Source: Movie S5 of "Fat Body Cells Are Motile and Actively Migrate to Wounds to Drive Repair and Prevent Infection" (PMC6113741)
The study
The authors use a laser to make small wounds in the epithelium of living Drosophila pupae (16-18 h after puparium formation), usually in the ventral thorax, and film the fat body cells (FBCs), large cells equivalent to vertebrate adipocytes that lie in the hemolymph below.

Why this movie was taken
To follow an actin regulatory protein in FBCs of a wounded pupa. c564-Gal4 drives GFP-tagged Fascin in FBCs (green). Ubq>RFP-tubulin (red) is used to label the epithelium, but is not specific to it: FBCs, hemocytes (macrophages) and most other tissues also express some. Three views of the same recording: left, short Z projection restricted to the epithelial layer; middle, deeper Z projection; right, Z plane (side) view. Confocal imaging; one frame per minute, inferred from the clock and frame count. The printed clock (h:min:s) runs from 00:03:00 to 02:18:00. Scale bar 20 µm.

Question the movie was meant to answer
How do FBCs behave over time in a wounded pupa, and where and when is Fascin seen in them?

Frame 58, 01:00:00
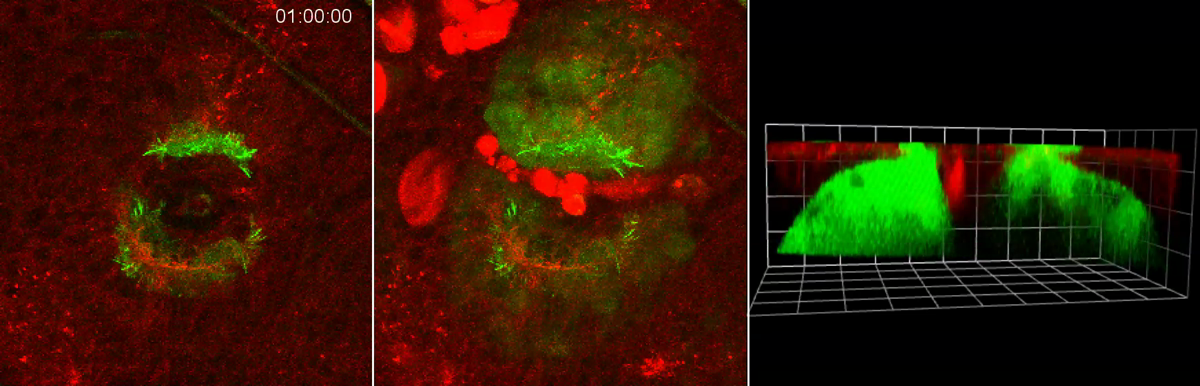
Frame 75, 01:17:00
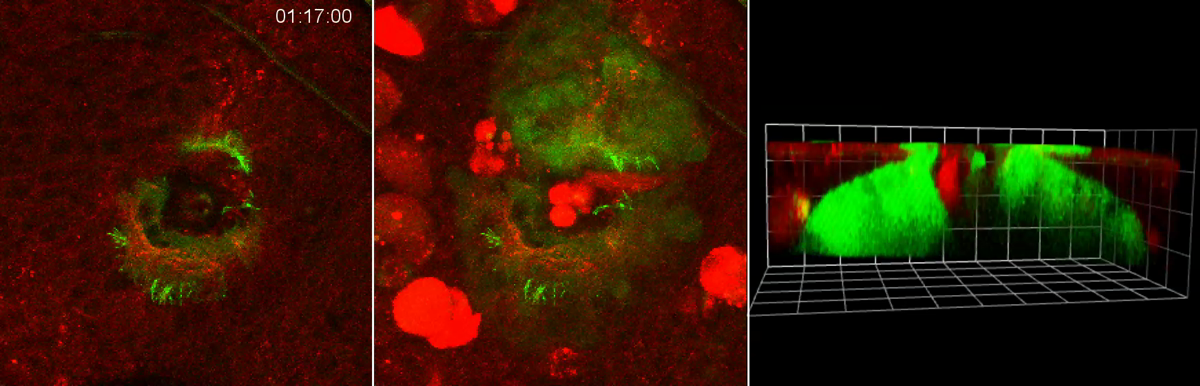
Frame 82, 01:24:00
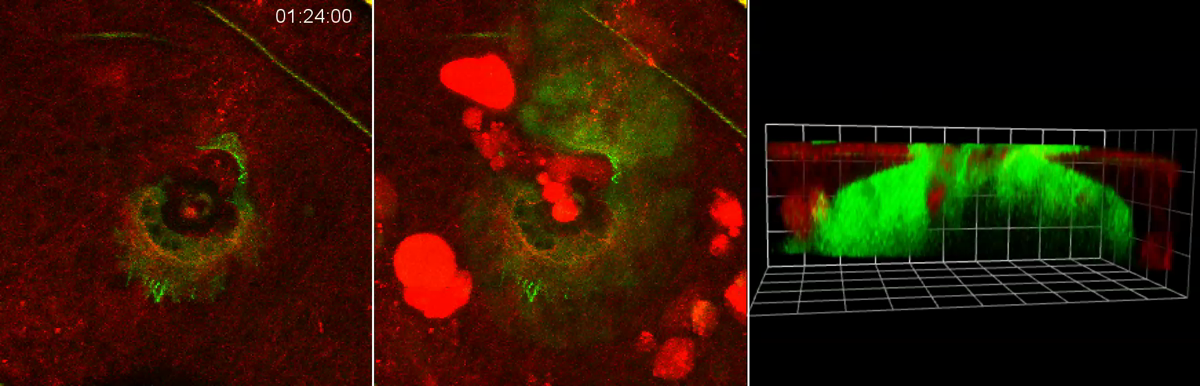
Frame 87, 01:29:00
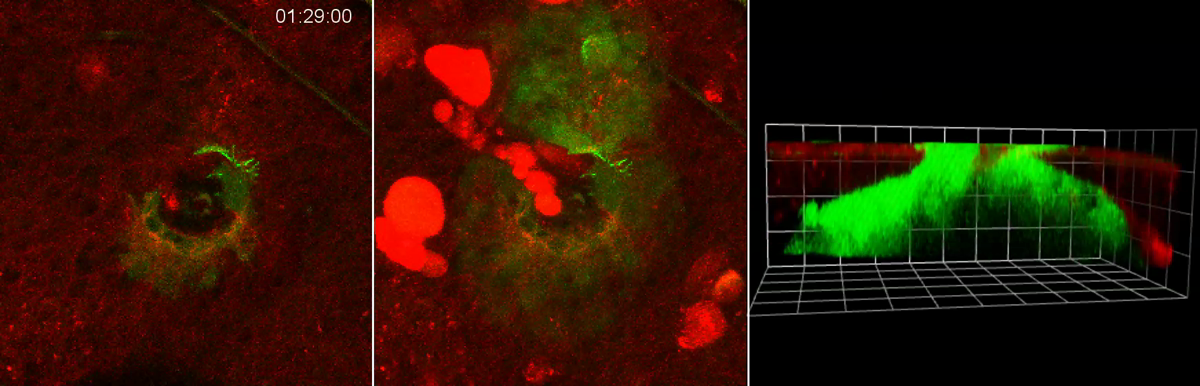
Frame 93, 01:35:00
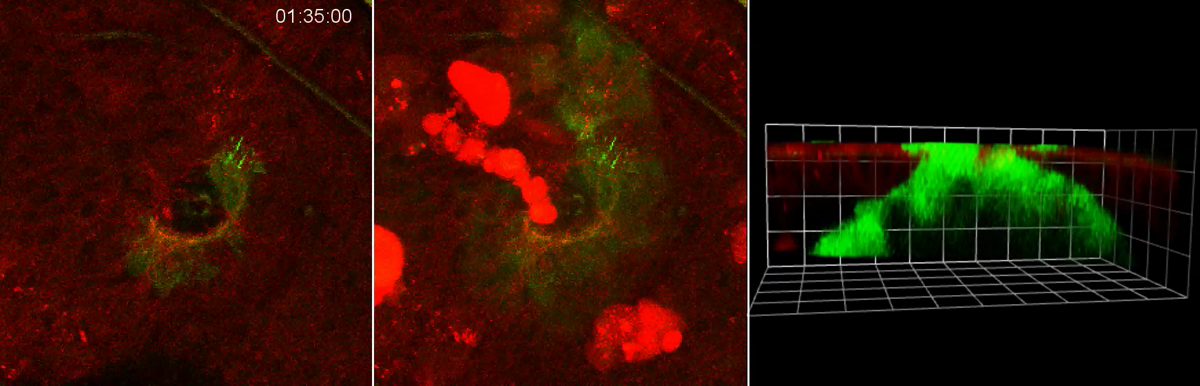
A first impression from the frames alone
An FBC clamps the epithelial edge like a rivet, with a flange over the outer face of the sheet. Seen: from about 1:00 the first cell's plateau widens past its neck. A thin Fascin layer then lies flush with the outer face, with epithelial tubulin between it and the shoulder of the cell body. By 1:35 the cap overhangs on both sides of the neck. Fascin spikes at the rim point away from the hole. The background implies that FBCs lie below the sheet. A cell gripping both faces would be a mechanical fastener rather than a plug pressed on from beneath. The functional reading is inference, and axial blur is a limit.

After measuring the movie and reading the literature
Fat cell flange over wound edge: already reported
In one filmed wound, two fat body cells push a thin sheet out through the hole and spread it outwards at the level of the outer skin surface, as the authors themselves describe; whether this grips the edge like a rivet was not tested.

What is missing comes first. No epithelial membrane marker, unoccluded section or mechanical test exists here; 0 of 4 other movies opened show a clear flange over the outer face; and neither published section shows one.

When fat body cells reach this pupal wound they rise into the hole and spread a thin, Fascin-rich sheet. In 2 of 2 cells, at one wound, the cap becomes wider than the neck. The first cell has no overhang at frames 41-45 against the y 156 level, and 36-38 px (about 10 µm) at frames 81-85, with a dip at frame 73; the second reaches about 20 px. At 1:35 caps overhang on two outer sides, but the overlapping cells cannot be assigned with confidence, so "both sides of the neck" of one cell is not established. En face, Fascin extends about 10 µm beyond the tubulin ring at frame 50 and about 17 µm at frame 93, mainly because the margin closes while the rim stays put. Outward-pointing spikes beat chance clearly only in the lower crescent at frames 66 and 75, and in the upper arc at frame 93.

Is the sheet on the outer face? On the right its upper edge is 2.1-3.5 px above the neighbouring epithelium in 8 of 9 frames, with one failed measurement. On the left the difference is mostly under 1 px and reversed in one frame. Two-colour autofluorescence shows no large channel shift. But the side views are opacity renderings, in which green hides red, and the cap touches the top of the volume. I put the outer-face reading at about 65%, partly on the authors' own wording.

The paper already reports it: lamellipodia from the cells' apical surfaces "reached around and out of the wound margin, to form a tight seal", citing this movie. Figure 5D prints this recording, including side views of the flange at 1 h 11 and 1 h 31. Figures 1 and 4 draw and show plugs without a flange. Searches found no later paper on it.

Left as new are a few measurements from one wound and the rivet idea. The near-fixed rim would suit gripping, but equally spreading on the apical surface or cuticle. The rim withdraws by about 1:43, and the authors describe sealing and wedging. No force, knockdown or membrane label tests gripping.

Verdict: a real shape, seen in two cells at one wound, described and illustrated in the source; its side of the sheet is probable, its clamping untested. Low interest.

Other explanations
1) Lamella within or between the upper epithelium and apical matrix, its height exaggerated by axial blur and opacity rendering: about 24%. For: offset about 1 µm or less; left edges unresolved; occlusion. Against: right-side offset in 8 of 9 frames with no matching chromatic shift.
2) Lamella beneath the epithelium: about 7%. For: body-cavity anatomy and EM contact on the underside. Against: a red band separates cap from shoulder, and the cap is at the top.
3) Pure clipping or projection artefact: about 4%. Clipping flattens a top but does not make it wider than the neck; the outward spread is also seen en face.
Function: a sheet spread for sealing or adhesion, without gripping, is at least as likely as a rivet. The rim withdraws at about 1:35-1:43, and the paper reports faster closure when FBC recruitment is blocked, so they infer partial obstruction of closure.

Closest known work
PMC6113741 (source, opened, passages): nearest known. Same cells, same recording; reports apical lamellipodia reaching around and out of the margin to seal it. Left as new: only the overhang numbers, the near-fixed rim while the margin closes, and the untested clamp idea.
PMC12148041 (opened, passages): FBC swimming in unwounded pupae without lamellipodia; nothing on flanges in the passages read.
PMC479041 (opened, passages): larval puncture wounds plugged by cell debris; not FBCs, no flange.
PMC8728012 (not opened; abstract only): larval hemocytes spread at wounds.

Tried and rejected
Flat top as plain clipping: rejected as the whole cause, since overhang develops with time and is seen en face. Chromatic z shift: not supported by the autofluorescent line. Same-column red before and after the flange: too weak, because of drift and sheet tilt. Nuclei in mmc3 as an independent test: no clear flange. Spikes pointing outward all round the rim: rejected for the upper arc before frame 93. Assigning the two edges at 1:35 to one cell or two: tried, could not be told.

